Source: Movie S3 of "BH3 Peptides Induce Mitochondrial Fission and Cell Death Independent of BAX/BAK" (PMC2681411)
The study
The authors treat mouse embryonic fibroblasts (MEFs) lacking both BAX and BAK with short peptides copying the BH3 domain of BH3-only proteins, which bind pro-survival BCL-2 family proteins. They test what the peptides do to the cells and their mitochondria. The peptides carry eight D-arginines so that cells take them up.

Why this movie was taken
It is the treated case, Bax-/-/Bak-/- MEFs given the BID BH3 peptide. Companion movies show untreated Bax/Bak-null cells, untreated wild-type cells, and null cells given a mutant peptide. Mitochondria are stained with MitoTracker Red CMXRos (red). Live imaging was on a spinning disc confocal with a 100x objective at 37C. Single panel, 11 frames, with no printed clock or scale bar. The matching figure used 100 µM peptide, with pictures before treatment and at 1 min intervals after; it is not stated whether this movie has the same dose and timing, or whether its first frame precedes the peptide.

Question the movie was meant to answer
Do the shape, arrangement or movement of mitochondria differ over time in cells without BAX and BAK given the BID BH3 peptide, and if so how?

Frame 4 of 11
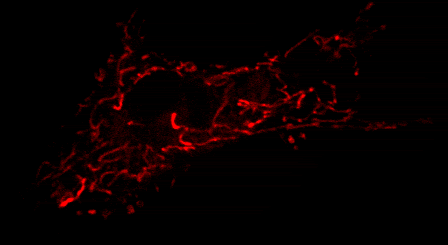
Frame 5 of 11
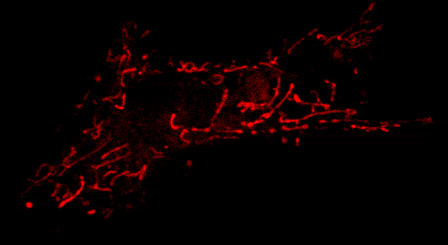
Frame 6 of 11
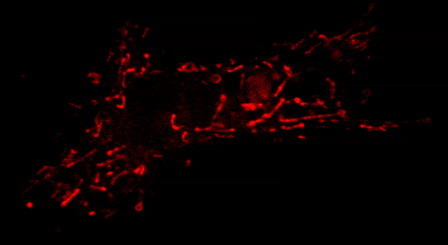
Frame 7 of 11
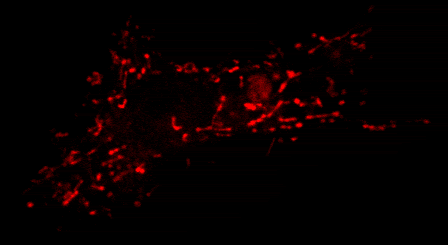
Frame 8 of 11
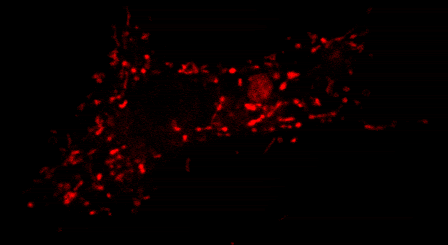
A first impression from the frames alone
A bounded, mitochondria-excluding body gains dye while the network breaks up. Seen: a faint rounded area is already outlined by a curving tubule in frames 1 and 3. It becomes a grainy disk by frame 4, and in frames 6-9 it is about as bright as many mitochondria. Its border stays fairly sharp, mitochondria never cross it, and the presumed nucleus stays much darker. Inference: dye may leave mitochondria and bind in one selective compartment instead of filling the cytosol. Candidates are a micronucleus or nuclear lobe with accessible contents, a large endocytic vacuole (arginine-rich peptides are often taken up by endocytosis) or the Golgi region. Because it was outlined from the start, it is more likely an existing compartment being loaded than a new one. Per-frame display scaling can exaggerate absolute brightness, but it does not easily explain a gain relative to mitochondria in the same frame; focus could.

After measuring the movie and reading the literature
Mitochondrial dye loads one body beside the nucleus
In the one cell filmed with the BID peptide, a sharp-edged body about 4-5 micrometres wide beside the presumed nucleus becomes roughly as bright as the mitochondria while their network breaks up; it is probably an existing compartment taking up dye, but neither its identity nor a role for the peptide was tested.

What the claim needs and lacks comes first: there is no organelle or DNA marker, no z-stack, no raw intensity and no second movie with active peptide. This is one body in one cell (1 of 1 BID movies; 0 of 3 other movies, none with active peptide).

Within those limits the observation holds. As the network breaks up, a rounded body beside the presumed nucleus fills with red signal. Frames appear auto-scaled with black clipped, so only same-frame comparisons count. The body rises from about 0.11 of the mitochondrial median in frames 1 and 3 to 0.34 at frame 4 and 1.59 at frame 11. Black clipping could reduce the true gain to about 3-fold, but does not abolish it. Among 647 tiles across the cell, the largest gains are all on or beside the body. It also pulls away from nearby cytosol, 1.2-fold to 4.6-fold.

It behaves like a structure. Its edge is sharp on three sides, its area is steady in frames 7-11 and its grain persists. Mitochondrial sharpness shows no trend matching the rise. Still, frames 1-4 shift strongly, so the body moving into plane may exaggerate the onset. 'Outlined from the start' is only partly right: a faint glow is present, but the early tubule ring is larger than the final body.

Cytosolic haze roughly doubles at frame 4 and stays flat while the body keeps gaining; mean mitochondrial length drops most between frames 5 and 6. I infer that an existing compartment takes up dye from depolarising mitochondria; the paper reports TMRE loss with this peptide. The cause is untested, and two results speak against a specific peptide effect: juxtanuclear haze also rises with mutant peptide in S4, from 0.12 to 0.25-0.44 of mitochondria after strict masking, and Fig 7 shows no body in the BIM or NOXA+BAD cells, which also fragment.

Identity is open. Golgi/cytocentre is slightly favoured over a large endolysosomal body. A nucleolus or micronucleus is less likely, since the large presumed nucleus barely loads and so small a dye should cross nuclear pores, but is not excluded. A new peptide vacuole is disfavoured by the glow at frame 1.

Fig 7A already pictures the body at 10 min, unremarked in the passages read. Off-target MitoTracker Red has been argued in PMC10917768. What remains new is the timed loading of one bounded body in one cell: modest interest, testable with organelle and DNA counterstains and an uncoupler.

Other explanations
1) Focus change, drift or thickening bringing an already bright body into plane, about 17%. For: poor correlation of frames 1-4; haze also rises in S4; no z-stack. Against: rise continues 1.19 to 1.59 in frames 7-11 at correlation 0.78-0.90 with stable area; sharpness shows no matching trend; sharp edge excludes blurred mitochondria.
2) Nucleolus, micronucleus or nuclear lobe, about 15%. For: round shape and dark moat; S1 nucleus has a nucleolus-like patch. Against: the large presumed nucleus stays dim without a loading nucleolus, and a dye this small should cross nuclear pores (established knowledge/inference). The moat is no darker than thin cytoplasm, so not diagnostic. No DNA stain: not excluded.
3) New peptide-induced endocytic vacuole, about 5%. For: polyarginine peptide. Against: faint signal in frame 1, which matches the 0-min panel; no visible vesicle fusion or movement.
4) Only mitochondria losing signal under rescaling, about 3%. Against: body also gains against cytosol and presumed nucleus. Mitochondrial loss may still inflate the ratio.

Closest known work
Nearest opened: PMC10917768 (passages), which argues MitoTracker Red can be enriched in ER, Golgi, lysosome and plasma membrane through potential and thiols. Same: off-target MitoTracker signal. Differs: it studies dye transfer between cells. What is left as new is only the timed loading of one bounded body in one BID-treated cell. PMC2681411 (opened): same cell, body pictured but not discussed in the passages read. PMC11083894 (opened, passages): CMXRos background in cytoplasm and nucleus; no timed loading. PMC5867146 (opened, passages): MitoTracker Red is a P-gp substrate; no such redistribution in passages read. PMC6614423 (abstract only): Noxa-derived peptide fragments and swells mitochondria.

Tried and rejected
A filled-blob search found the body in main frames 5-11 but also mitochondrial clumps in the controls (S2 ratios 0.8-1.2), so it cannot count bodies across movies. Half-maximum segmentation in frames 5-6 merged with mitochondria and was dropped. Moat darkness as proof of an enclosing nucleus was dropped: as dark as thin cytoplasm. Masking mitochondria strictly in S4 did not remove its rising haze (0.12 to 0.44, non-monotonic), so this went against a peptide-specific reading. The black-offset test shrank the possible fold gain to about 3. Searches for CMXRos moving to nucleoli, Golgi or lysosomes on depolarisation found no direct match, in openly licensed titles and abstracts only.

